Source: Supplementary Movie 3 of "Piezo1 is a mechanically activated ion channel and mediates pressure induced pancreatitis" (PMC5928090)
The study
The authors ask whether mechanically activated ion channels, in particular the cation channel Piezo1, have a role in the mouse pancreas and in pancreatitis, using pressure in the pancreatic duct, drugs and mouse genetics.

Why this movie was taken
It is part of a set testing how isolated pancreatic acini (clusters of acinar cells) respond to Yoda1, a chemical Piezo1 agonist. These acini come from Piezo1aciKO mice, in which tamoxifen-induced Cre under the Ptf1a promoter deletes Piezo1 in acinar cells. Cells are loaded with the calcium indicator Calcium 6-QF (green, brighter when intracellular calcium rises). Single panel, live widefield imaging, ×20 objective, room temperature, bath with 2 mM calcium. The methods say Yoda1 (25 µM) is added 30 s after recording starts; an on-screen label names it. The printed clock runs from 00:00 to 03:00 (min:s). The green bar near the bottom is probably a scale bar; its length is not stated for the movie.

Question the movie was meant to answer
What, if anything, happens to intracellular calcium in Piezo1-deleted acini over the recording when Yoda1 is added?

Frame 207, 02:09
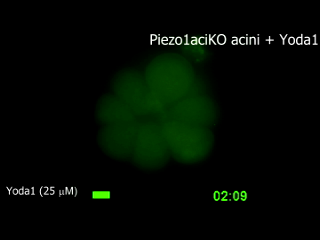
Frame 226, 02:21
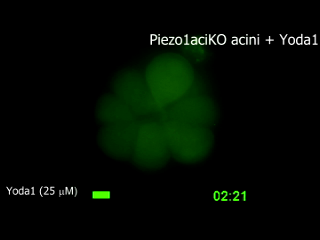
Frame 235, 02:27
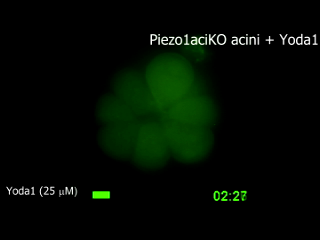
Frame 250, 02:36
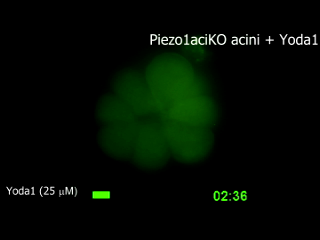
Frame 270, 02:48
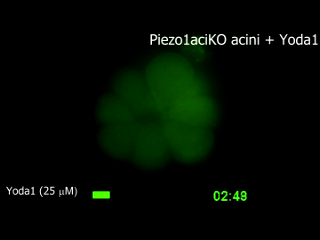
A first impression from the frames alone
A delayed, recruiting calcium burst in a Piezo1-deleted acinus about 100 s after nominal Yoda1. Frames: after a quiet baseline and only one small apical event at 01:33, cells rise one after another from about 02:08, and two new cells are still rising when the recording ends. The number of active cells grows with time rather than staying sporadic. Known: acinar cells can oscillate spontaneously, and Cre deletion can be mosaic. Inference: the long silence followed by recruitment could be a slow Piezo1-independent Yoda1 or vehicle effect, residual Piezo1 in some cells, or spontaneous activity. If the acinus is scored as simply non-responding, this activity is lost. The recording is too short to show whether it stays transient.

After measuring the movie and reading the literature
Late calcium burst in one Piezo1-deleted acinus
In one cluster of pancreatic cells from mice engineered to lack the pressure channel Piezo1, at least 5 of 8 cells show a real calcium rise about 100 to 150 seconds after the channel's activator is added; the paper's own graph very probably already shows it for one cell, and the cause is untested.

The cause of this event is untested: there is no vehicle movie, no second knockout movie and no genotype of the imaged cells. What is seen is one acinus. Its cells lose dye signal steadily and, once that is corrected, none exceeds +6% in the first 125 s. Then at least 5 of 8 cells rise by more than 20%, under four bleach fits and, at 20% or more, with none. The bottom cell leads, the top cell across the lumen follows within about 4 s, then the right-hand cell and the one hidden behind it, and last a cell on the left, still rising when recording stops. A sixth is probable. Two others change no more than the debris used as a control, so I do not count them. The active area peaks at 160 s and then shrinks, so the first reader's ever-growing recruitment is not right. In raw brightness only two of eight cells pass their starting level, which is why the burst is easy to miss.

I think ordinary Piezo1-independent activity is likeliest (about 0.5). A small event occurs at 97 s in this acinus. In the wild-type movie 8 of 29 tiles exceed +20% before the Yoda1 label, and about half of acinar cells in slices oscillate unprompted (PMC9165796). Passage between coupled cells is inferred, not tested. Several results go against me. The acinus is nearly quiet for 95 s after the label. The plotted knockout trace with DMSO has no hump. The pre-label rise in the GsMTx4 movie is almost uniform and may be instrumental. Fig. 2e shows similar means with Yoda1 and DMSO, but a raw maximum over starting value could miss this burst, so it excludes little. Residual Piezo1 (about 0.2; reporter recombination 93%) and an off-target effect of Yoda1 (about 0.2; raised by a reviewer) both remain open.

The paper says knockout cells were insensitive, yet Fig. 2d plots a late hump reaching about 21 at 2.4 min, which best matches the bottom cell here (r = 0.88-0.91 after bleach correction, chosen as best of the regions; raw match poor). Fig. 2c shows the acinus during the burst. All six supplementary figures were viewed and none shows more knockout Yoda1 traces; knockout acini do respond to CCK.

So the event is very probably in print, uncommented. Left over is its order across 5 of 8 cells of one acinus. Ten-minute recordings of several knockout acini in vehicle and in Yoda1 would decide whether the drug matters.

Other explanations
1) Residual Piezo1 in one or a few cells, spreading to others: about 0.2. For: reporter recombination 93% (Supp. Fig. 2), so with 8 cells the chance of at least one unrecombined is about 44% (inference; assumes independence and that the reporter mirrors Piezo1 loss); some Piezo1 staining remains in KO tissue (Fig. 4a, Supp. Fig. 5), cell type not established. Against: onset about 100 s after the label against about 20 s in the plotted WT trace; 5 of 8 cells respond, too many for independent escape alone. Cells not genotyped.
2) Piezo1-independent effect of 25 uM Yoda1: about 0.2. For: it follows the drug; KO+Yoda1 humps while KO+DMSO does not in Fig. 2d; the GsMTx4 acinus also rises late; a reviewer suggested partial Piezo1 dependence and off-target effects. Against: Fig. 2e means are similar, KO+Yoda1 about 1.10 and KO+DMSO about 1.07. That test is weak: if F0 is the raw first frames, bleaching would hide most of this burst (6 of 8 cells at or below 1.00). LDH protection in KO (Fig. 2g) and by EGTA or GsMTx4 (Supp. Fig. 4) is another endpoint, dose and time.
3) Imaging artefact for the five cells: about 0.03. Against: cell-specific times, sharp borders, survival under 4 fits and none. For C, G and part of E an artefact remains quite possible. Other causes: about 0.07.

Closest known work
PMC5928090 (source, opened): nearest; plots the late KO hump for probably one cell of this recording, without comment. PMC9165796 (opened at passages): about half of mouse acinar cells in slices oscillate before stimulation, and it reviews gap-junction spread within an acinus; differs in wild-type slices, no Yoda1. PMC2777139 (opened at passages): 1-50 mM ethanol evokes irregular calcium oscillations in mouse acinar cells; differs in solvent, as the imaging stock here is DMSO. PMC13688990 (abstract listing only, not opened): Yoda1 inhibits Kv1.3, IC50 9 uM; shows only that off-target effects near this dose are possible. Left as new: the sequence across 5 of 8 cells of one acinus, a detail of a plotted event.

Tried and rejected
Drift, focus, clipping, repeated frames: do not explain the burst. Bleach-fit choice: 5 of 8 cells survive all 4 fits and no fit; E, G and C do not clearly. Debris as a negative control: it failed at the 10% threshold (+13-17%), so I moved the cell count to 20% and withdrew C and G. 'Most of the acinus' from the 84% area: narrowed for the same reason. Whole-acinus trace as the plotted KO curve: r = 0.59 corrected, -0.07 raw; rejected. WT and GsMTx4 movies as onset controls: rejected, both rise before the label. Fig. 2e as evidence against a drug effect: downgraded, since raw Fmax/F0 could miss this burst. Searches for an open paper with Yoda1 traces in Piezo1-knockout acini: only the source paper surfaced.

